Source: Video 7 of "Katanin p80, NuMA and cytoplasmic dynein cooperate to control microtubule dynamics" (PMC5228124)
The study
Mutations in KATNB1 cause severe human brain malformation. The authors study what p80 does in cell division and neuronal migration, using cultured cells, mouse embryonic brain, purified proteins, and induced pluripotent stem cells (iPSCs) from controls and from a patient with a KATNB1 mutation.

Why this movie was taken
It is the control for live imaging of mitosis in patient iPSCs. It appears to show human iPSCs without the KATNB1 mutation; the caption does not state the genotype. DNA is stained with Hoechst 33342 and shown in grey, in a single panel. The protocol also included the microtubule dye SiR-tubulin, but the caption for this movie mentions only DNA. Live imaging was on an Olympus IX-83 microscope. No clock or scale bar is visible in the first and last frames, and the frame interval is not stated. Some frames of the file are repeats.

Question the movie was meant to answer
How does the DNA of control iPSCs look and behave over time as cells divide, and how long does mitosis take?

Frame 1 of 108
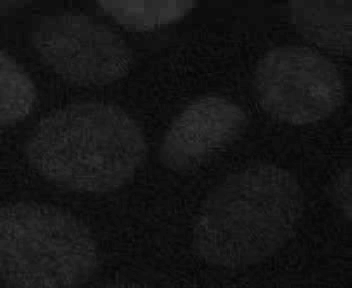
These are human pluripotent stem cells, apparently without the KATNB1 mutation, growing side by side and seen only through their DNA. Hoechst binds the minor groove of AT-rich DNA, so its signal reports where chromatin is and how tightly it is packed; the spindle, membranes and cytoplasm are invisible here. Pluripotent cells cycle quickly, with a short G1. At mitosis, condensin and histone changes compact the chromatin, the nuclear envelope breaks down, and spindle microtubules align the chromosomes before cohesin is cleaved and the sisters part. Katanin p80 is the regulatory partner of the p60 microtubule-severing enzyme and, in other cells, helps organise spindle poles. The control therefore sets the normal timing and geometry against which patient cells can be judged, with chromosome movement standing in for spindle function.

At this moment every nucleus in view appears to be in interphase: each is a round or oval body filled with dim, diffuse, weakly mottled DNA, with no separate chromosomes, metaphase plate or paired daughter masses. Very early prophase could be missed at this contrast. The central nucleus is smaller and somewhat brighter than its large neighbours, perhaps because its chromatin is more compact or it is earlier in the cycle, though nuclear tilt or focus could also explain it.

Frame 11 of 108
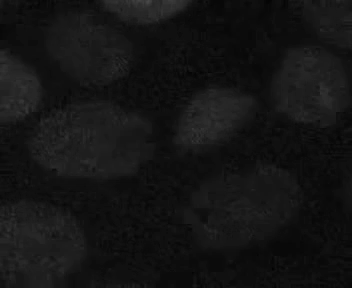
The cells remain in interphase, but their nuclei are being moved and reshaped within the colony. The large nucleus left of centre has become shallower, the large one below and to the right of centre has also flattened, and the small central nucleus has shifted toward its upper-right neighbour and looks more compact. Most nuclei moved the same way, which could include some stage drift, but the lower-left nucleus edge retreated in the opposite direction, so drift alone does not explain it. Actomyosin tension, microtubule motors and pushing by neighbours probably act on these nuclei, which are known to be soft in pluripotent cells because they contain little lamin A; rotation or a focus change could also alter their outlines.

The chromatin stays diffuse, with no individual chromosomes, so the central nucleus's smaller outline is not evidence of prophase. The change arrives as a single step after repeated images, so its speed cannot be judged.

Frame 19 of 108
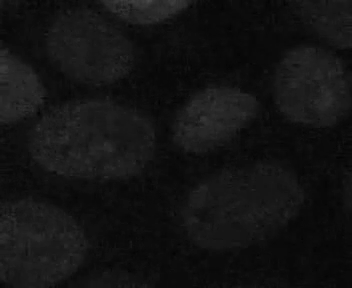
The cells stay in interphase, and nothing here shows any of them moving toward mitosis. Each nucleus holds its position while its outline and texture gradually become clearer, which fits the encoder refining one repeated image better than nuclei swelling or chromatin condensing. The faint grain now visible in the large nucleus left of centre, including a slightly brighter patch, is therefore not evidence of prophase; it probably reflects the ordinary mix of looser and denser chromatin in an interphase nucleus.

The clearer outlines weaken part of my last note: the central nucleus is a smooth, elongated oval with a fuller lower end, and the nucleus below and to its right is also fuller, so their apparent compaction and flattening were at least partly due to poor image detail. Because this stretch probably shows a single time point, its stillness says nothing about how long these cells remain in interphase, and mitotic timing cannot yet start.

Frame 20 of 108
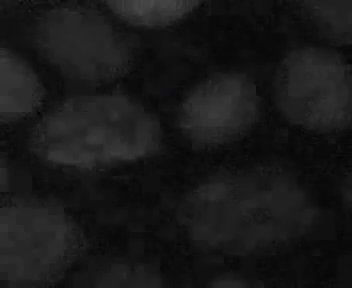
The large nucleus left of centre may be starting to condense its chromatin for mitosis. Its DNA has become coarser, with dense patches separated by darker gaps and a sharper lower border, while most neighbours stay diffuse. Every nucleus in view brightened in this step, most by 30-40%, so exposure or display scaling accounts for part of the rise; this nucleus rose most, by about 80%, and its outline became about a tenth shallower, so the same DNA may fill less area. Its coarse texture is the better evidence. In early prophase, CDK1-cyclin B activity and condensin II begin compacting chromosomes inside an intact nuclear envelope, which would give this texture. I cannot resolve threads, however, and a focus shift or coarse compression could exaggerate the patches; some gaps may be nucleoli.

The central nucleus has become rounder and moved away from the lower cells, while the upper-left nucleus shifted the opposite way sideways, so the cells are rearranging beyond any stage drift. This is probably one new time point, so prophase onset remains provisional.

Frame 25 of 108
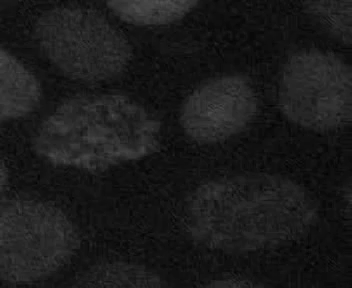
The large nucleus left of centre now looks more convincingly like a cell in prophase. Its chromatin is gathered into short, dense clumps separated by darker gaps, and its margin is scalloped, while its neighbours remain smooth or finely grained in the same, sharper image. That contrast weakens my concern that compression had created the patches. The clumps are spread across the whole nucleus and reach its edge, as expected when condensin is compacting chromosomes that are still held in their interphase territories, many tethered to the nuclear envelope. They have not gathered into a ring or plate, so there is no sign yet that spindle microtubules have collected them. Hoechst cannot show whether the envelope is still intact.

Nothing clearly moved over this interval, which is probably the same time point drawn more fully, so the clearer clumps do not measure the speed of condensation. The central nucleus is a tilted oval rather than as round as I described, with smooth interphase chromatin.

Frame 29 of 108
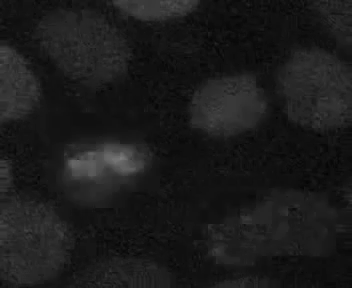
The cell left of centre has entered mitosis, and its spindle is probably gathering the chromosomes into a metaphase plate. The clumps that filled its nucleus have collapsed into a much brighter, uneven bar about two-thirds as long as that nucleus, near its former lower edge, which confirms the prophase reading. The nuclear envelope has almost certainly broken down, letting microtubules capture kinetochores while motors and growing microtubules bring the chromosomes toward the spindle equator. If this is an edge-on plate, the unlabelled spindle lies roughly across the bar.

The bar has two bright lobes and a dim haze below, so late prometaphase is as likely as metaphase; the haze could be unaligned or out-of-focus chromosomes, or a tilted plate. Prometaphase was largely skipped between these time points, so its duration cannot be read.

The central nucleus shifted rightward and stays diffuse. The nucleus below and to its right also moved and looks patchier, but coarse compression makes condensation there only a possibility.

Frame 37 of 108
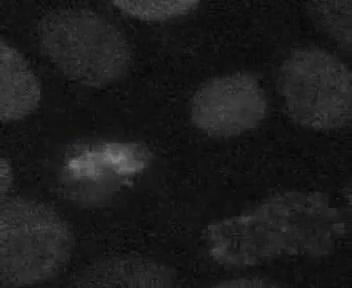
The nucleus below and to the right of the central one may be a second cell entering prophase. Its chromatin now resolves into small dense clumps and darker gaps, strongest at its left end, with a ragged margin, while the other interphase nuclei become smoother in the same image. That makes condensation more likely than my last note allowed, though its signal is still dim and the block-like edge means some of this pattern is compression.

In the mitotic cell, the chromosome bar holds its position, length and tilt but proves lumpy, with a notch underneath and a small separate speck below its right lobe. The speck could be a chromosome not yet drawn to the spindle equator, which would favour late prometaphase over a finished metaphase plate; the persistent haze below the bar fits this too, or a tilted plate.

No nucleus moved, so this is probably one time point being redrawn, and the stillness is no evidence of a metaphase pause or checkpoint delay.

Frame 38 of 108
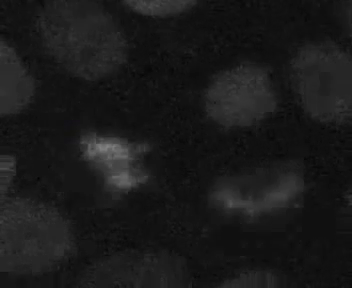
The second cell has now entered mitosis, confirming its provisional prophase. Its patchy nucleus has collapsed into a brighter, curved band, narrower than the nucleus was, with haze in its hollow. A curved, fuzzy band fits prometaphase, when kinetochore motors and spindle microtubules sweep chromosomes into an arc or ring before a flat plate forms. Both cells passed from clumped chromatin to a gathered band within about one sampling step.

The first cell's chromosomes have reorganised from a long bar into a shorter oblique mass, with two bright lobes joined by dimmer DNA and projections opening to the right. Spindle rotation, or a prometaphase ring seen obliquely, could produce this, so my bar need not have been a finished plate. Early anaphase with incompletely separated sisters is also possible, but the lobes are not clean, parallel daughter sets. Coarse compression prevents a decision, and I would not call the projections misaligned chromosomes.

The other nuclei shift slightly but stay in interphase.

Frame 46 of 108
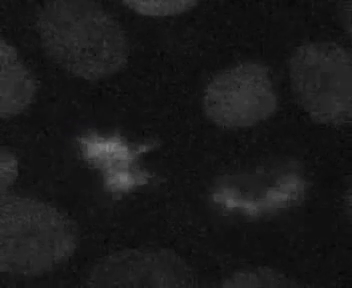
Both mitotic cells still look like prometaphase, and their chromosomes hold the same positions, so this is probably the same time point drawn more fully and says nothing about speed or arrest.

The first cell's projections sharpen rather than fade: a thin one reaches outward from the upper lobe and a blunter one from the lower, both still joined to the main mass. I was too cautious about them. They are probably real chromosome arms, or chromosomes not yet drawn into the plate, which in other cells can be pushed outward by chromokinesins along spindle microtubules. Both point to the same side instead of toward each other, and DNA still bridges the lobes, so early anaphase becomes less likely, though a tilted spindle keeps it possible.

The second cell's band resolves into a chain of dense clumps curving around a dimmer hollow. This supports chromosomes gathered in an arc around the unlabelled spindle, perhaps around one pole, before they flatten into a plate.

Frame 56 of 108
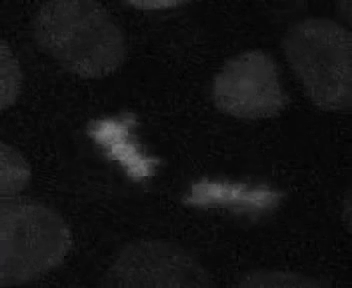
Both mitotic cells have brought their chromosomes into more compact bars, probably metaphase plates seen nearly edge-on, and the first may have recovered a stray chromosome on the way. At the intermediate time point its main mass is a steep hourglass, and one small hooked piece of DNA lies apart from it, about two-thirds of a plate length off the equator on one side. It carries roughly 2-3% of the mass's Hoechst signal, about what one chromosome of 46 would, and sits where a spindle pole might lie. A polar chromosome fits: in other human cells these can be the last to align and need the motor CENP-E to leave the pole [PMC9101661]. A micronucleus or DNA fragment is also possible. By the next time point the piece is gone; it may have joined the plate, but its journey was not captured and it could have left focus.

The first cell's mass is now a narrower oblique bar, with only short projections left at its two ends, which argues against early anaphase. Its changing tilt suggests the spindle, or the whole cell, is turning.

The second cell's arc first opened into dim, uneven patches with a separate streak, then became one straight, brighter bar. Kinetochore motors and microtubule dynamics probably drew scattered chromosomes to the equator, although a tilted ring turning edge-on would look similar.

Neither cell has separated its sisters. The first has stayed gathered through about four apparent time points, perhaps while the checkpoint awaits its last attachments; without the frame interval this is not evidence of delay.

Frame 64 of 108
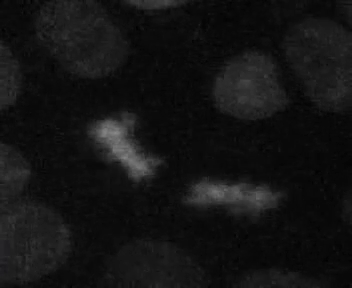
Both mitotic cells still hold their chromosomes in single bars, with no sister separation, and nothing moves, so this is probably one time point drawn more fully. It adds nothing to the timing of metaphase.

The sharper detail shows how unfinished the plates look. In the first cell, short projections persist at both ends of the bar, one from the upper end and one from the lower, on the same side. They could be arms of large chromosomes, which in other human cells often lie at the plate's rim, or chromosomes still being drawn to the equator; a curved or tilted plate would look similar. The detached piece of DNA does not reappear in the clearer image, which fits its having joined the plate, although it could still lie out of focus. The second cell's bar is less straight than I described, with uneven clumps and a dim bulge beneath its far half. Late prometaphase or early metaphase fits both cells, and Hoechst cannot show whether every kinetochore is attached.

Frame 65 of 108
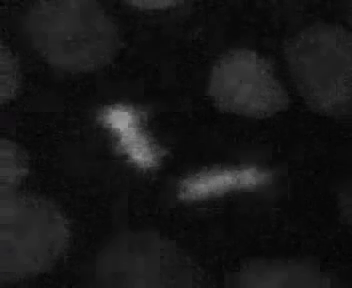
Both cells have probably tightened their metaphase plates while their spindles turn. In the second cell the chromosomes now form a straighter, more even bar and the dim bulge beneath it is gone, as expected if kinetochore microtubules and chromokinesins have balanced the last chromosomes at the equator. Its bar has tilted by roughly 15 degrees, while the first cell's has turned slightly in the opposite sense and shifted against the sideways drift of several neighbours, so stage movement alone cannot explain both. Cortical dynein pulling on astral microtubules probably swings each spindle, although whole-cell rotation would look the same through DNA.

In the first cell the upper projection fades to haze and the lower is only a small bump. Coarse compression can hide thin arms, so this alignment is provisional. The bright patch at the upper end is block-shaped and is not evidence of extra compaction. Neither cell has separated its sisters.

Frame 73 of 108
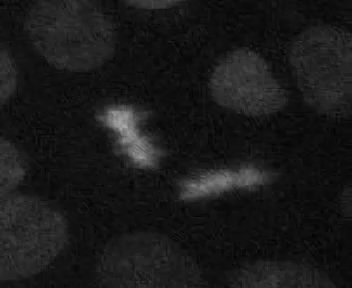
Both cells are still holding their sister chromatids together at the spindle equator, and no nucleus moves, so this is probably the same time point drawn more fully. It adds no time to metaphase and shows no spindle rotation or anaphase onset.

The added detail separates the two cells a little. In the second, the chromosomes remain a thin, nearly straight bar with tapered ends and no bulge beneath, which supports a well-formed metaphase plate seen edge-on. In the first, the bar keeps two lobes with a narrower waist, and a short, faint projection stands out from the upper end, so I was too ready to say it had tightened its plate. Chromosome arms at the rim, a few chromosomes still being drawn in, or a tilted or bent plate could each explain this. Its bright upper patch has smoothed into the surrounding DNA, as expected if compression had exaggerated it. The neighbours' finely grained chromatin remains in interphase.

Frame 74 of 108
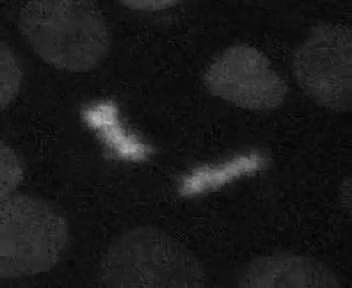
Both mitotic cells keep their chromosomes at the spindle equator while their spindles apparently go on turning. The second cell's plate stays straight and swings a further 8 degrees or so in the same direction as before, pivoting about its left end with its length unchanged. The first cell's chromosomes now turn the same way by about 10 degrees, reversing their previous small turn, and move toward the upper-left nucleus. The neighbours shift in different directions without a matching rotation, so stage movement does not explain it. Dynein pulling on astral microtubules probably turns the spindles, though rotation of the whole rounded cell remains possible.

The first cell's bar still has two lobes and a narrower waist, with a bend and a faint extension at the lower end. Its upper projection is no longer distinct, which may mean better alignment there, but coarse compression could hide thin arms. Neither bar has split into two parallel sets, so anaphase has not visibly begun. The first cell has now held a gathered bar for several apparent time points, but the unknown interval prevents a duration.

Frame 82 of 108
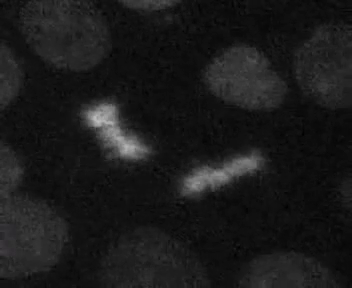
Both cells still hold their sister chromatids together in single bars, and no nucleus moves, so this is probably the same time point drawn more fully. It adds no time to metaphase and no further spindle rotation.

The first cell's chromosomes again resolve into two lobes joined by a narrower, dimmer waist, with the lower lobe tapering outward. Because this dumbbell shape has recurred at several time points, it is probably real: a bent or tilted plate, or a ring of chromosomes seen obliquely with more DNA in the line of sight at its ends. Early anaphase fits poorly, since the lobes sit at the two ends of the bar rather than as parallel sets on either side of it.

The second cell's plate stays thin and nearly straight, with only small notches along its lower face, probably the uneven edge of chromosome arms. This remains the better-formed metaphase plate, although it was gathered later.

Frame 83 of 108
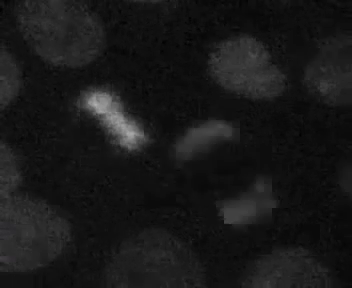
The second cell has entered anaphase: its sister chromatids have parted and its spindle has pulled them into two daughter sets. Its single plate is replaced by two dimmer masses on opposite sides of the old equator, separated roughly at right angles to the former bar by nearly its length. By then, the checkpoint had presumably been satisfied, letting APC/C activate separase to cut cohesin; kinetochore fibres then shorten while the poles probably move apart. Onset fell between time points, so its speed is hidden.

Each set should hold half the DNA, although focus and coarse compression may add to the dimming. The upper set curves open toward its sister, probably because arms trail. The lower set's projection could be a trailing arm, but its blocky edge makes lagging uncertain. No DNA bridge is visible.

This cell took about five apparent sampling steps from its prometaphase band. The first cell gathered its chromosomes earlier yet still holds one bar, now straighter, consistent with each cell controlling its own checkpoint.

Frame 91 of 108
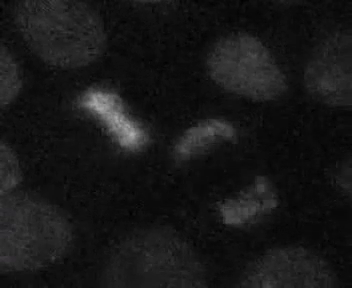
The second cell remains in anaphase and the first still holds its sisters together. Neither cell's chromosomes move, so this is probably the same time point drawn more fully, and it gives no speed for anaphase and adds no delay to the first cell.

The lower daughter set keeps its projection as the detail improves, still joined at one end and pointing toward its sister, so I now think it is more likely to be real. Long arms trailing behind centromeres that kinetochore fibres have pulled ahead would give this shape, and would also explain why the upper set curves the same way; a lagging chromosome is less likely but not excluded. The space between the sets stays dark, arguing against a thick chromatin bridge, though Hoechst would miss ultrafine ones. Both sets are still compact bands, with no sign of rounded, decondensing telophase nuclei.

The first cell's bar stays straight, with only a shallow waist, which fits a better-aligned metaphase plate than its earlier dumbbell.

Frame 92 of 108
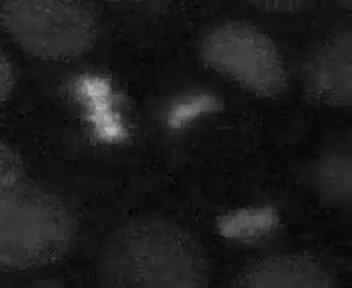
The second cell has moved further into anaphase, probably late anaphase. Its two daughter sets are now about one and a half times as far apart, and the space between them stays dark. The lower set moved away from the old equator while several interphase neighbours shifted the opposite way, so drift does not explain the separation. Sliding of antiparallel midzone microtubules and cortical pulling on the poles probably drive this elongation (anaphase B), along with any remaining kinetochore-fibre shortening; without visible poles the two cannot be separated.

The lower set's projection is gone, leaving a compact bar, as expected if a trailing arm was drawn in, which makes a lagging chromosome less likely. The upper set looks shorter and tighter; neither has rounded into a telophase nucleus, and Hoechst cannot show a cleavage furrow.

The first cell still holds one chromosome mass, swung roughly 20 degrees steeper, so its spindle or whole cell is still turning. A waist and faint shoulder reappear, but coarse compression leaves full alignment uncertain. There is no clear sister separation.

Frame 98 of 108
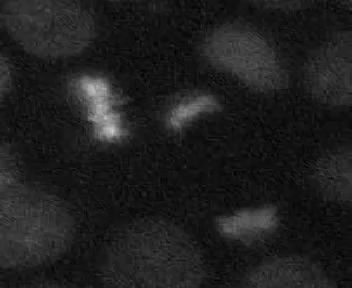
The second cell remains in late anaphase and the first still holds its sister chromatids together. No chromosomes move, so this is probably the same time point drawn more fully, adding nothing to the speed of separation or the length of metaphase.

The lower daughter set is less of a plain bar than I described: its middle bulges away from its sister and its right end tips back toward it. The upper set curves the opposite way, with a faint wisp at its lower end. These mirrored curves fit centromeres being pulled ahead while outer chromosomes and long arms trail. The gap shows no thick chromatin bridge, and neither set has rounded into a telophase nucleus.

The first cell's bar keeps its steep tilt and kinked, lumpy outline. Its faint shoulder persists as thin haze facing the dividing cell, possibly chromosome arms or a tilted part of the plate, so complete alignment remains unproven.

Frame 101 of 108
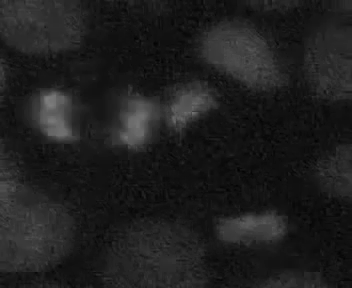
The first cell has entered anaphase: its sister chromatids have parted, and the spindle has pulled them into two daughter sets of similar size. They are already slightly farther apart than the old bar was long, about the same distance as the second cell's sets when its split first appeared, so separase must have cut cohesin within this unseen interval. The lower ends of both sets bend toward each other, perhaps as trailing arms, but the blocky detail is unreliable. The space between them is dark, arguing against a thick chromatin bridge, and no separate piece of DNA is left outside the sets.

The split confirms that the persistent waist and haze did not mark a failed or arrested division. From gathered bar to visible anaphase took about eight apparent sampling steps, against five in the second cell, so control cells differ in timing; without the interval this gives no minutes.

In the second cell, the daughter sets move only slightly farther apart, so separation is slowing. The upper set is dimmer and wider, the lower longer; early decondensation toward telophase is possible, but coarse compression could produce the same softening.

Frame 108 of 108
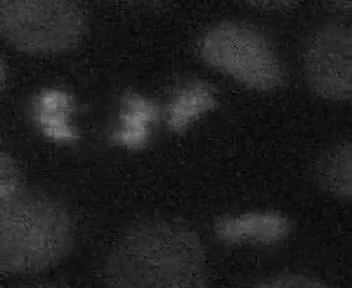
Both dividing cells remain in anaphase, the second probably late in it. No chromosomes move, so this is probably the last time point drawn more fully, with no new information on speed.

In the first cell, both daughter sets keep lower ends that taper toward each other as the detail improves. I was too doubtful about these: they are probably chromosome arms trailing behind centromeres pulled poleward. The gap stays dark, with no thick chromatin bridge or separate lagging mass.

The second cell's sets stay softer and dimmer than the first cell's in the clearer image, so compression alone is a weaker explanation. As the further advanced cell, it may be starting to decondense its chromatin, but a focus difference could look similar, and neither set has become a rounded nucleus.

The movie thus ends with two apparently even segregations in control cells, before visible nuclear re-formation. Hoechst cannot show cytokinesis, and without the frame interval mitosis cannot be timed in minutes.

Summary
These human iPSCs rebuild their DNA into compact chromosomes, gather them on an unlabelled spindle and divide them between two daughters. Hoechst reports only chromatin, so envelope breakdown, cohesin cleavage and motor forces are inferred. New images arrive about every nine frames, twelve in all. All nuclei looked interphase through frame 19. The first cell showed clumped, prophase-like chromatin by frame 20 and a gathered bar by frame 29. Its neighbour looked clumped at about frames 29–37 and formed a curved band by frame 38. In frames 47–55, one time point, a small hooked piece of DNA, about one chromosome's worth, lay well off the first cell's main mass; it was gone by frame 56. Both cells had bars by frame 56, and these went on turning, the first until about frame 92, probably as spindles rotated. The second cell's sisters had parted by frame 83 and stood further apart by frame 92, then separated more slowly. The first cell stayed in a lumpier bar until its sisters had parted by frame 101. By frame 108 each cell had two daughter sets without thick bridges, but none had become a rounded nucleus.

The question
The movie answers the first part fairly clearly and the second only partly. Control DNA goes from diffuse (frame 1) to clumped (frames 20–25), gathered (frames 29 and 38), bar-shaped (frames 56–82) and split into two similar sets (frames 83 and 101). One probable unaligned chromosome appeared before metaphase, but no clear lagging chromosome or thick bridge at anaphase. From gathered chromosomes to visible anaphase took about eight sampling steps in the first cell and five in the second, each uncertain by about a step. In the companion patient movie (Supplementary Movie 8), chromosomes already gathered at its start separate only after nearly forty images, but its interval is not given either, so the comparison is suggestive only. Minutes cannot be given without the frame interval, and total mitosis cannot be measured because the movie ends before nuclei re-form. Two cells, probably controls, cannot define a normal range.

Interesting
First, the later-gathering cell divided first. The slower cell was the one with the detached piece, and later a recurring waist and projections. A polar chromosome, which in other human cells can be slow to align [PMC9101661], may have held its checkpoint. It was gone about five steps before anaphase was seen, however, so it cannot by itself explain the whole wait. Strong light also prolongs mitosis and delays alignment in other human cells [PMC10620154]. The order and the piece are well supported; the cause is a guess. Kinetochore and Mad2 reporters, with a lower light dose, would test it.

Second, the bars turned by roughly 10–20 degrees between images, independently of neighbouring nuclei. In the patient movie with tubulin labelled, the plate and both spindle poles turn together, so spindle rotation is a reasonable reading here. Dynein could drive it, and it could settle which way daughters are placed in the colony. I am fairly confident of the turning, less of its cause. SiR-tubulin with a membrane marker would separate spindle from whole-cell rotation; dynein or LGN inhibition would test the motor.

Third, two adjacent cells entered mitosis within about one step. They might be sisters keeping similar cycle timing, or simply coincide in a fast-cycling colony. Confidence is low with one pair; lineage tracking over a full cycle, comparing sisters with unrelated neighbours, would decide.

